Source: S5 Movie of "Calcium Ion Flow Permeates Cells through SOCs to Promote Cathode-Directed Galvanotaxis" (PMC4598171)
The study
The authors culture mouse skin fibroblasts (from postnatal day 1 mice) and human PC3 cells in a narrow PDMS chamber, apply a direct-current electric field (EF), and use drugs and medium changes to ask how cells sense it.

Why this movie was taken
It compares fibroblasts under four drugs in a field (5 V/cm according to the matching figure). Four panels: top left nifedipine (voltage-dependent, L-type calcium channel blocker; 20 or 25 µM, the paper gives both); top right BAPTA-AM, labelled BAPTA (intracellular calcium chelator, 25 µM); bottom left 2-APB (100 µM) and bottom right SKF96365 (10 µM), both store-operated calcium channel blockers. There is no untreated panel. No fluorescent marker is described for these migration recordings; the green appears to be image tint. The arrow labelled EF points right; the electrodes are not labelled. Time-lapse recording was one image per 6 min for 7 h; the printed label runs from 1h to 7h and may count hours coarsely. Scale bar 100 µm.

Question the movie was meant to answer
How do fibroblasts behave in an electric field under each of these four drugs, and do the panels differ?

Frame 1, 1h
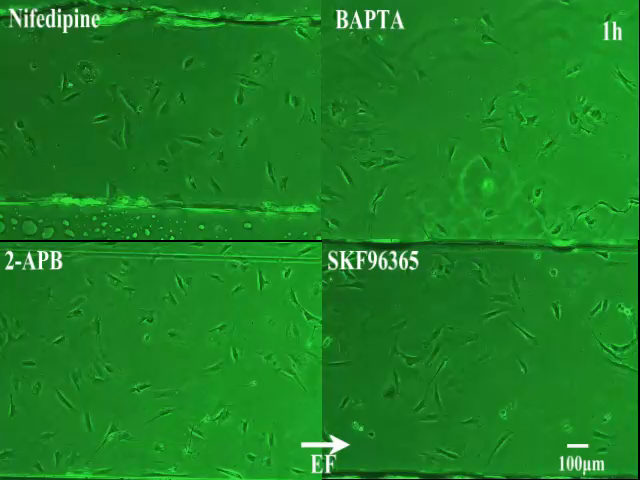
These are mouse skin fibroblasts, crawling cells that normally extend an actin-driven front, grip the substrate through integrin adhesions, and use myosin II to pull up the rear. Calcium helps coordinate this cycle, promoting contraction through myosin light-chain kinase and adhesion release through calpain. An imposed field acts mainly at the membrane: at 5 V/cm, a 100 µm cell lying along the field spans about 50 mV, so its cathode-facing end is depolarised and its anode-facing end hyperpolarised. The field can also drag charged membrane proteins sideways. Either effect could give the cell a direction.

The drugs test whether calcium carries that signal: nifedipine blocks L-type entry, BAPTA buffers cytosolic calcium, and 2-APB and SKF96365 block store-operated entry, though both also hit other channels.

At 1 h the fibroblasts in all four panels are mostly attached and sparse, many of them spindle-shaped or tapered, so none of the drugs has abolished adhesion or spreading. Their long axes point many ways, with no obvious common alignment to the field. A few compact, bright cells, clearest in SKF96365, are probably rounded and weakly attached, dividing or dying. One frame cannot show migration, and without an untreated panel the drugs can only be compared with one another.

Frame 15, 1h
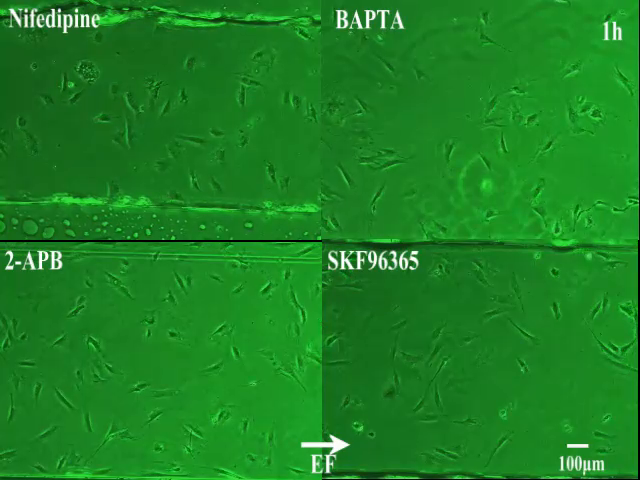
Fibroblasts under all four drugs are remodelling their shape, and the nifedipine cells have begun to turn across the field before any clear shared move along it. In nifedipine, several oblique or compact cells have become steeper and narrower over these 35 minutes or so, while axes in the other panels have shifted much less. Centres move only a few µm, with no reliable common direction.

Cell ends change outline in every panel, clearly in BAPTA and 2-APB, probably through local extension and retraction. Actin assembly and adhesion turnover therefore seem to continue even with calcium buffered or its entry blocked, although the degree of block is not measured here.

In SKF96365, the bright cluster at the arrowhead-side edge of view looks flatter and less bright. Some of those rounded cells have probably re-spread, making death a less likely explanation for them.

Fibroblasts often take hours to respond fully to a field, so the small displacement does not show that calcium blockade prevents sensing. The early lead in turning is the only hint of a difference between the drugs, and the nifedipine cells already lay somewhat steeper at the start.

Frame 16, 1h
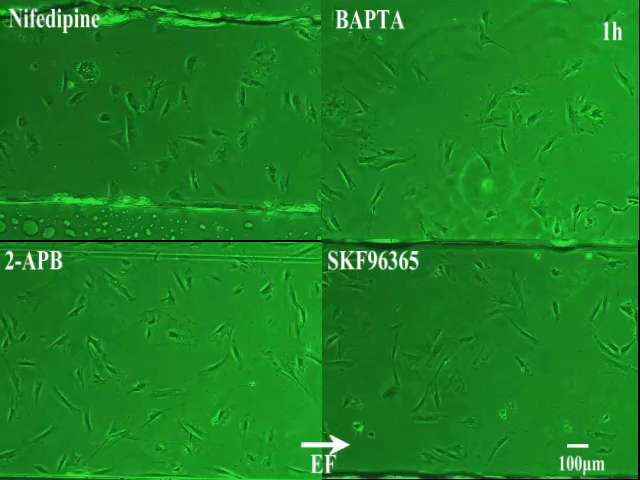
The fibroblasts do not change here: both pictures carry the same recorded image, so thin ends that look longer are only detail drawn more sharply. Nothing can be read from this pair about speed of protrusion or retraction.

The sharper picture does show the cells' state better. Several 2-APB cells are surrounded by thin veils and long fine processes, which implies that broad, flat protrusions form and hold with store-operated entry targeted. In nifedipine more cells already lie steeply across the field than in the other three panels. BAPTA's loose group still has long processes lying partly along the field.

Fibroblasts in other studies often turn perpendicular to a strong field, so the steeper nifedipine axes may be the start of that response, though some of those cells were steep already.

In SKF96365, several compact, bright cells remain round, so re-spreading is not general. Poor attachment or drug stress is possible. No panel yet stands apart in direction of travel.

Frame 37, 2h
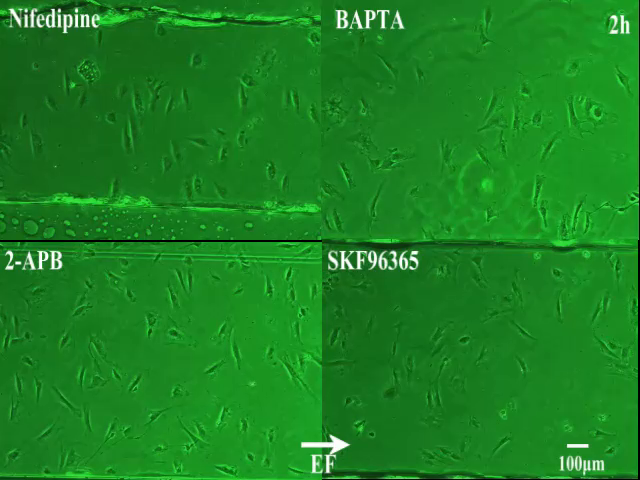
The fibroblasts are turning across the field, and the nifedipine cells have also started to travel. In all four panels more long axes now lie steeply to the field, most in nifedipine and least in SKF96365. BAPTA's stretched pair on the side away from the arrowhead has pulled in its ends, and a field-parallel 2-APB cell has become compact. Long SKF96365 processes have retracted, leaving shorter, steeper cells. A cell in BAPTA's clumped group has drawn out into a spindle across the field.

Nearly all tracked nifedipine cells have shifted in the arrow's direction, typically by about 14 µm in 50 minutes, so travel does not wait for turning to finish. BAPTA and 2-APB cells have moved about 5 µm and SKF96365 cells less.

Turning probably pairs retraction of electrode-facing ends with persistence of flanks less exposed to the voltage difference; a cell 20 µm wide spans only about 10 mV once turned. Rho-driven contraction is one candidate, but fibroblasts in the same study's ROCK-inhibitor movie also turn, so ROCK may not be required.

Untreated cells there turn too. Turning therefore seems to tolerate these calcium treatments, although block is unmeasured.

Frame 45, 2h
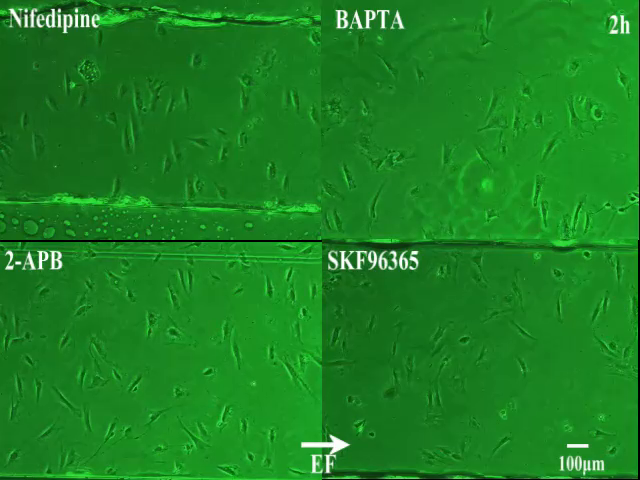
The fibroblasts are holding and refining their steep orientation while nifedipine and BAPTA cells keep edging in the arrow's direction. Over these 20 minutes nearly all tracked cells in those two panels moved the same way, but by only about 3 µm; 2-APB cells moved about half that and SKF96365 cells hardly at all.

The clearest changes are local. In 2-APB, an oblique spindle near the middle has drawn in to a short, compact cell, as expected if an end gives way before the cell re-extends, though ordinary shape cycling could do the same. In BAPTA, the steep cells near the chamber wall stay upright, while the thinly stretched cells elsewhere still keep long processes partly along the field. Those processes may be held by old adhesions, so turning is uneven from cell to cell.

Contraction and extension therefore continue with calcium buffered or store-operated entry targeted. Several rounded SKF96365 cells have not re-spread, but most neighbours remain attached. Turning is still more conspicuous than travel, and the drug difference in travel is small here.

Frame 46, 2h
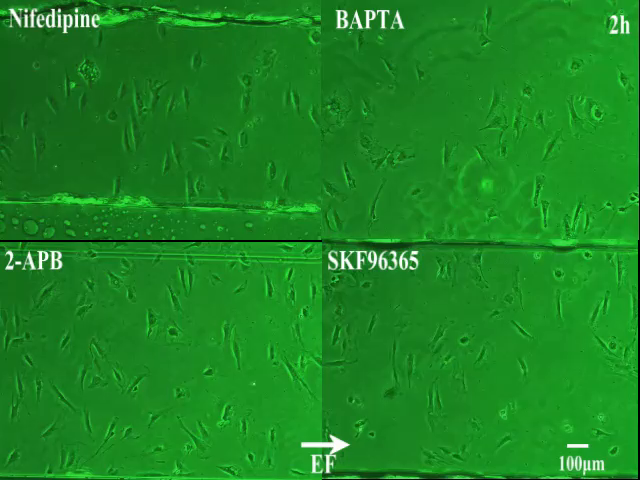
The fibroblasts continue to trade processes along the field for extensions across it, but only six minutes have passed and the SKF96365 changes cannot be timed. That whole panel brightens abruptly, cell-free areas included, while the other three do not. Its lighting or exposure therefore changed, and a gap in its recording is possible.

Across that break, a thin SKF96365 cell lying partly along the field has pulled in to a short body, while its neighbour has become a long, steep spindle. Two more cells nearby lie longer across the field. These are probably the same slow retraction and extension seen earlier, appearing together because of the break, rather than a burst of turning.

The end states still matter. Cells have changed axis while their bodies stayed close to where they were, so shape can turn without the cell travelling. A few spread or oval SKF96365 cells and one 2-APB cell look rounder, which weakened adhesion, mitosis or drug stress could explain.

No shared step can be resolved in any panel over so short a time.

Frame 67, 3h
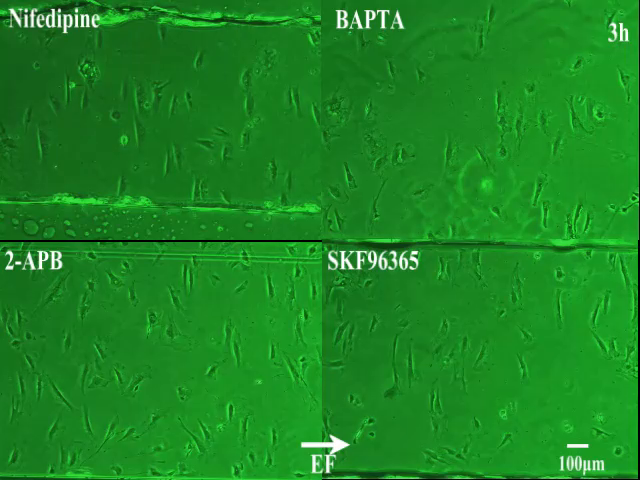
The fibroblasts remain mostly steep to the field, and the nifedipine cells keep creeping in the arrow's direction, by about 12 µm in the last 50 minutes. BAPTA and 2-APB cells have moved about half as far the same way. SKF96365 shows a small, inconsistent shift, with some cells going back. If the arrow follows convention, this is toward the cathode; the same study describes untreated fibroblasts under a like-drawn arrow as cathode-directed. A steep cell can probably creep sideways from a broad flank, so turning need not prevent directed migration.

In nifedipine, one of two adjacent spindles held its shape, then pulled in abruptly and became round and bright while its neighbour stayed extended. Mitotic rounding is plausible, but no division is visible, and detachment or death would look similar.

Rounding is reversible elsewhere: a compact 2-APB cell has re-spread with processes, and one in SKF96365's rounded cluster has lengthened. Drug toxicity therefore becomes less likely for those cells, although other SKF96365 cells remain round.

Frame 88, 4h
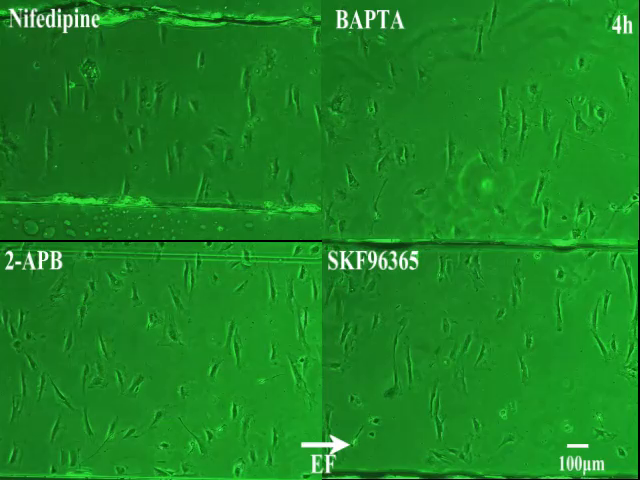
The fibroblasts are separating turning from travel, most plainly in SKF96365. Upright nifedipine and BAPTA cells have moved in the arrow's direction by typically 7-9 µm, the fastest by about 30 µm, without turning back toward the field axis. 2-APB cells share that direction at about half the distance, so they are slow rather than directionless. SKF96365 cells have gained only about 2 µm, yet they keep aligning: one oblique cell has become upright.

The field can therefore probably set cell axis with very little net movement. A target shared by both store-operated blockers may support the directed step, but both hit other channels. Continued movement in BAPTA argues against a simple need for high bulk calcium, unless buffering is incomplete.

The rounded nifedipine cell has divided. The bright ball split into two touching bodies about 25 minutes after it began to round; they flattened end to end across the field and then drew apart beside the extended neighbour. Mitosis and cytokinesis therefore go to completion under L-type block.

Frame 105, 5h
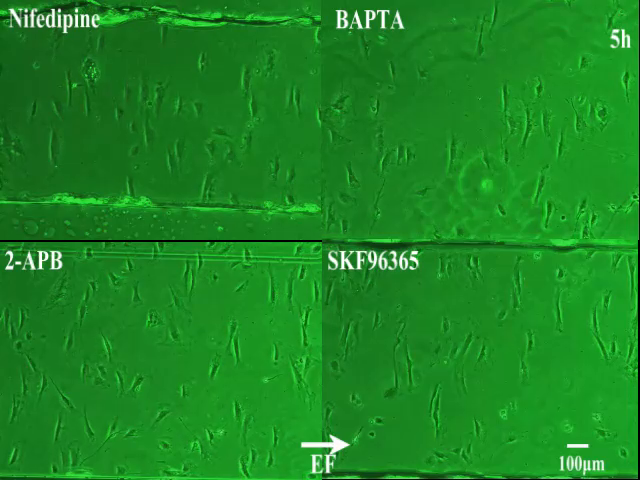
The fibroblasts are holding their perpendicular axis while their travel stays unequal between drugs. Nifedipine and BAPTA cells have crept on by about 5-7 µm in some 40 minutes, a few by up to 25 µm, so buffering calcium leaves them no slower than L-type block. 2-APB cells moved about 4 µm, almost all in the arrow's direction. SKF96365 cells show hardly any shared step.

SKF96365 has not frozen the cell machinery: a thin cell in mid-panel has lengthened across the field. At the end of a cluster of upright cells, another pulled in to a bright ball, stayed round for about 20 minutes, then re-flattened within the interval beside its still-extended neighbours. That duration suits mitosis, and transient loss of adhesion is the main alternative; two daughters cannot be told apart with confidence.

Contraction, re-adhesion and protrusion therefore continue, so the missing step probably reflects poor coupling of field direction to protrusion, or slow motility generally. This panel alone cannot separate those.

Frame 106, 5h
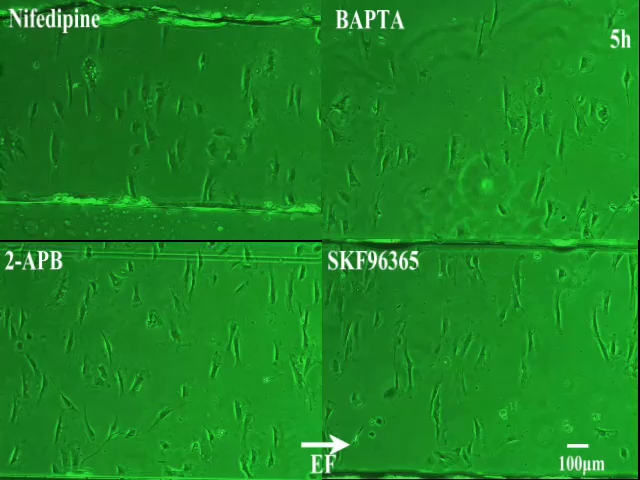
The fibroblasts keep their axis across the field and have moved too little to measure, because only one recording step, six minutes, has passed. At their usual pace nifedipine and BAPTA cells would cover about a micrometre, so the small shift is not a pause and says nothing about the drug ranking.

Cell ends do look different. In SKF96365, a long upright spindle near the chamber wall shows a fan at one end, and the compact cell beside it is more drawn out. A thin upright cell in mid-panel has lost some length. Fan-shaped and tapered ends imply that actin growth and retraction continue without sustained displacement along the field, which argues against general motor failure under SKF96365. How fast they formed is uncertain, since the picture also sharpens here.

In 2-APB, most cells are upright, but a few still lie obliquely or keep long processes partly along the field. Alignment is therefore a bias that individual cells can escape, perhaps when adhesions or neighbouring processes guide extension.

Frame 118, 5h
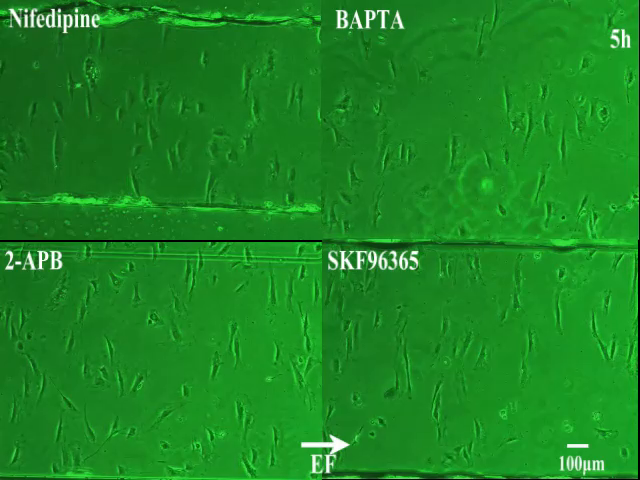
The fibroblasts are continuing their slow sideways creep without giving up the perpendicular axis. In half an hour nifedipine and BAPTA cells have typically shifted about 5 µm in the arrow's direction, and the faster of the two nifedipine cells against the chamber wall by about 20 µm. 2-APB cells moved about half the typical distance, mostly the same way, which favours slow directed movement there over none. SKF96365 cells gained about 1 µm.

The pace matches earlier long intervals, so travel looks slow and sustained, as expected if flank protrusion and adhesion release advance a wide, upright cell in small increments.

In BAPTA, a cell in the cluster near the wall has drawn out into a distinct upright spindle, so buffering has not stopped elongation. In SKF96365, a long, curved spindle ends against a steeper neighbour, and the two form a V. Cells there can probably contract and extend; persistent, field-biased protrusion is what seems lacking, though SKF96365's other targets could explain that.

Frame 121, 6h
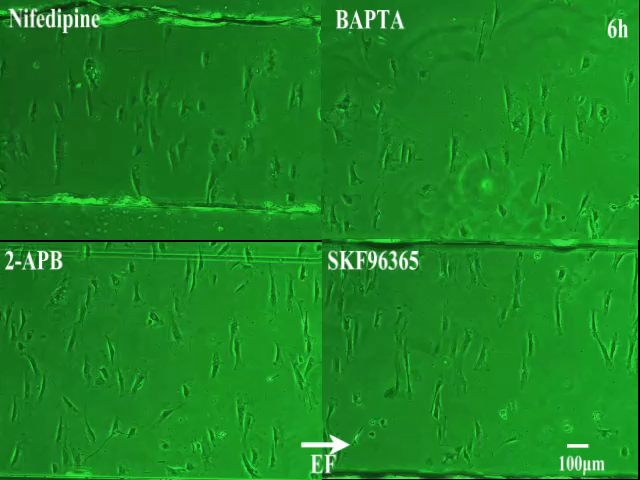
The fibroblasts are refining their shape across the field during a single six-minute step, too short to show travel. Nifedipine and BAPTA cells have gained about 1-2 µm, what their steady pace predicts, and 2-APB and SKF96365 cells less. This neither sharpens nor weakens the drug ranking.

Shape changes are easier to see. A compact BAPTA cell has lengthened into an upright spindle without moving along the field. An oblique 2-APB cell has shortened, having lost much of a long tail on the side away from the arrowhead.

Losing a rear process could release adhesion ahead of the next step, though it may be ordinary shape cycling. Retraction and elongation continue despite calcium buffering or 2-APB, so neither treatment blocks the contractile or protrusive machinery. Longer windows are needed to judge direction.

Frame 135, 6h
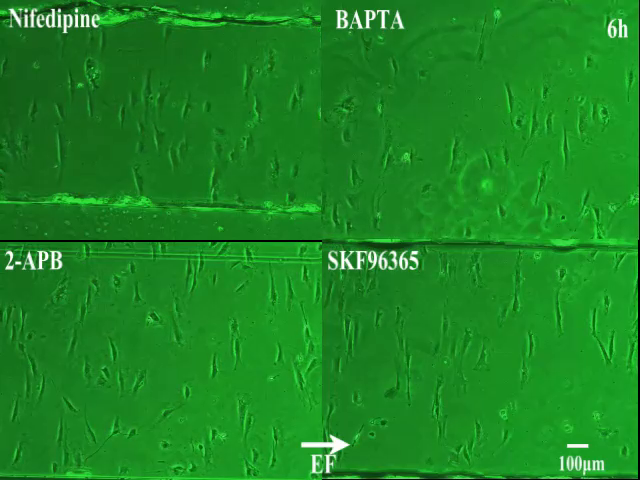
The fibroblasts keep creeping sideways while holding their axis across the field. In about 35 minutes nifedipine cells have typically shifted 8 µm in the arrow's direction, including the two against the chamber wall, and BAPTA cells 5 µm. 2-APB cells moved 2 µm, mostly the same way, and SKF96365 cells about 1 µm, so the drug contrast persists. In SKF96365, a thin cell that lay obliquely, partly along the field, has swung steeper. Alignment is therefore still being refined there, which again separates turning from travel.

Late in the interval two BAPTA cells round up: one of the two short upright cells in the row beside the thin stretched processes, and a spindle near the panel's edge far from the visible wall. Each becomes compact and bright while most neighbours stay spread. Mitotic rounding is plausible, but calcium-chelator stress or detachment would look the same, and no daughters are visible. Their contraction suggests that calcium buffering has not stopped cortical remodelling.

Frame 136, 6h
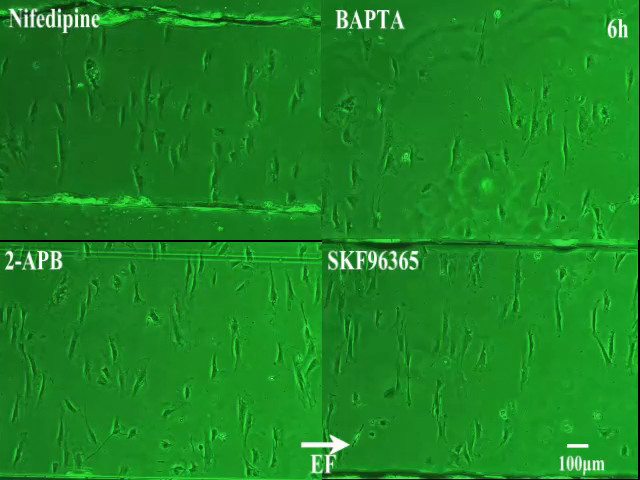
The fibroblasts do not change here: this pair repeats one recorded image, so neither travel nor reshaping can be judged and the stillness is not a pause in creep. Any outline that looks trimmed or broadened is only redrawn more sharply.

The cells' state is still informative. Nearly all elongated cells under every drug now stand across the field, including those in SKF96365, where travel is least. BAPTA's two rounded cells are compact and bright beside spread neighbours, and they have been round for only minutes. That is too short to separate mitosis from weak attachment or drug stress. Mouse fibroblasts usually stay round through mitosis for tens of minutes, so daughters would not be expected yet.

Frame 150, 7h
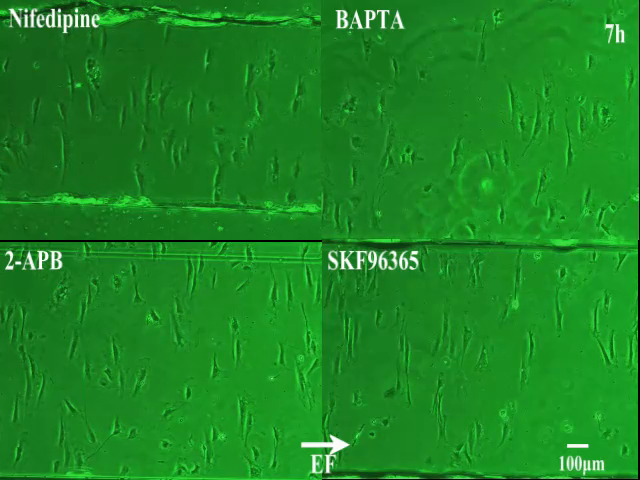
The fibroblasts remain upright across the field while nifedipine and BAPTA cells continue their sideways creep, by typically 7-8 µm in about 35 minutes. The faster cells, including one of nifedipine's wall pair, have covered 10-20 µm. 2-APB cells moved about 2 µm and SKF96365 cells not at all on average, so the drug contrast has recurred.

Both rounded BAPTA cells have stopped being simple balls. The one beside the stretched processes became irregular and bright, then resolved into two bodies next to the neighbour that never rounded. The one near the panel's edge also became lobed, as if dividing. About half an hour from rounding to two bodies fits mitosis, so division is now the likeliest reading for the first cell and plausible for the second. Calcium buffering at this level has not stopped cytokinesis.

In SKF96365, the lower of two upright cells lying end to end has contracted into a bright ball, joined by a thin process to the cell above. Cortical contraction probably began before that process let go, whether through mitosis or weakened adhesion. Shape control persists there despite the missing directional step.

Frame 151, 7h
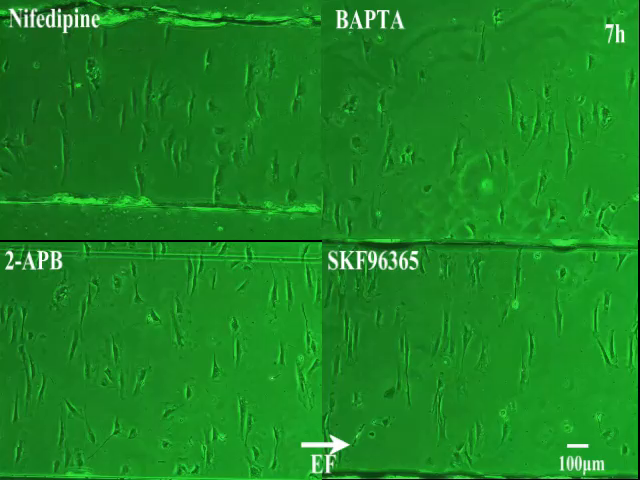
The fibroblasts cannot be seen to change here, because this pair repeats one recorded image. It adds nothing to the drug contrast, and the absence of travel in every panel is not a common arrest.

The SKF96365 ball still sits on its thin process below an upright neighbour. The process is probably a retraction fibre held by old adhesions after the cortex contracted, or the neighbour's own tail. Mitosis and weakened adhesion both remain open for that cell. BAPTA's new pair of bodies lies beside the spread neighbour, as expected of daughters that have just begun to flatten.

So far, perpendicular alignment has developed under all four drugs, while slow creep in the arrow's direction has been clear in nifedipine and BAPTA, weaker in 2-APB and slight in SKF96365. Orientation and travel therefore probably depend partly on different steps, though no calcium pathway can be assigned from drugs with several targets.

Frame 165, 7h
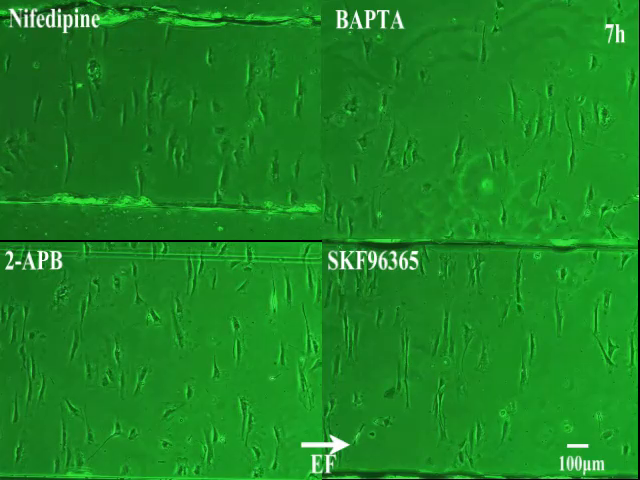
The fibroblasts are coming out of rounding as pairs and rebuilding their axis across the field. In BAPTA, the two bodies beside the stretched processes have flattened and drawn out into short, steep spindles, one beside and one partly above the other, next to the neighbour that never rounded. The rounded cell near the panel's edge has also become two bodies, which move apart across the field. Both cells have therefore very probably divided under the chelator. Daughters aligning from a round start suggests that cells can establish the axis afresh, though nearby processes might guide them.

In SKF96365, the bright ball lengthens, then a bright transverse line separates a longer body, which spreads back along the process, from a small one at the far end. Division across the long axis is the likeliest reading, and lasting detachment or death is unlikely.

Late on, an upright 2-APB cell becomes bright while its long upper process stays attached, perhaps starting to contract.

Creep continues: over about 35 minutes nifedipine and BAPTA cells have typically moved 7-8 µm in the arrow's direction, 2-APB cells 2 µm and SKF96365 cells about 1 µm.

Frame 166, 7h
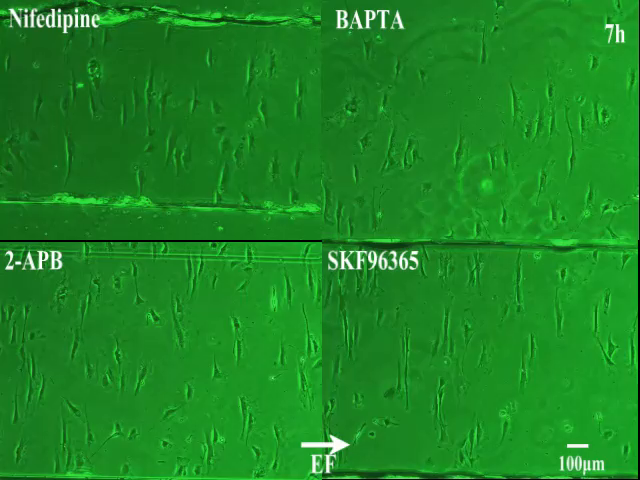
The fibroblasts keep their axis across the field during one six-minute step, in which a single 2-APB cell contracts visibly. The upright cell that had brightened has lost most of its long, thin upper process, some 100 µm of it, and its body looks shorter and more compact. Contraction has become the better reading, with the process giving way after the body rounded rather than before. The cell is not yet a ball, so mitotic entry and weakening adhesion both remain possible; the neighbouring spindle keeps its shape, which makes a general loss of adhesion less likely.

Elsewhere the cells are nearly where they were. Nifedipine and BAPTA cells creep about a micrometre in this time at their usual pace, so the lack of visible travel is not a lull, and the drug contrast is neither strengthened nor weakened.

BAPTA's paired daughters and SKF96365's re-spread pair keep the steep axis they have just rebuilt. Axis control therefore persists with calcium buffered and with store-operated entry targeted.

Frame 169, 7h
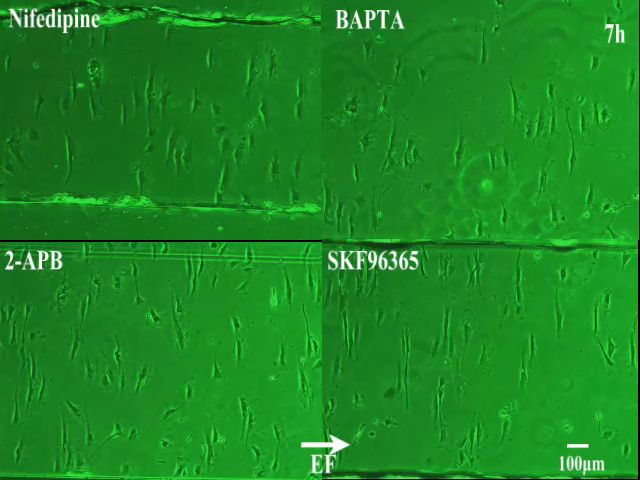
The fibroblasts change very little over this last interval, which holds only one recording step of six minutes. Under all four drugs they keep their axis across the field. Nifedipine and BAPTA cells are displaced by no more than the micrometre or two their steady creep predicts, so this is a short interval and not an arrest.

The contracting 2-APB cell is slightly more compact and has not re-extended. Mitotic entry and weakening adhesion both remain possible for it. BAPTA's daughters and SKF96365's probable daughters keep their shapes.

The short interval says nothing new about the drug contrast. Alignment under all four treatments remains the firmest result. The slower creep in 2-APB and the slight net shift in SKF96365 rest on the longer windows. Untreated fibroblasts filmed in the same study, which also turn and move in the arrow's direction, make them look like real reductions, though each drug is seen in a single chamber.

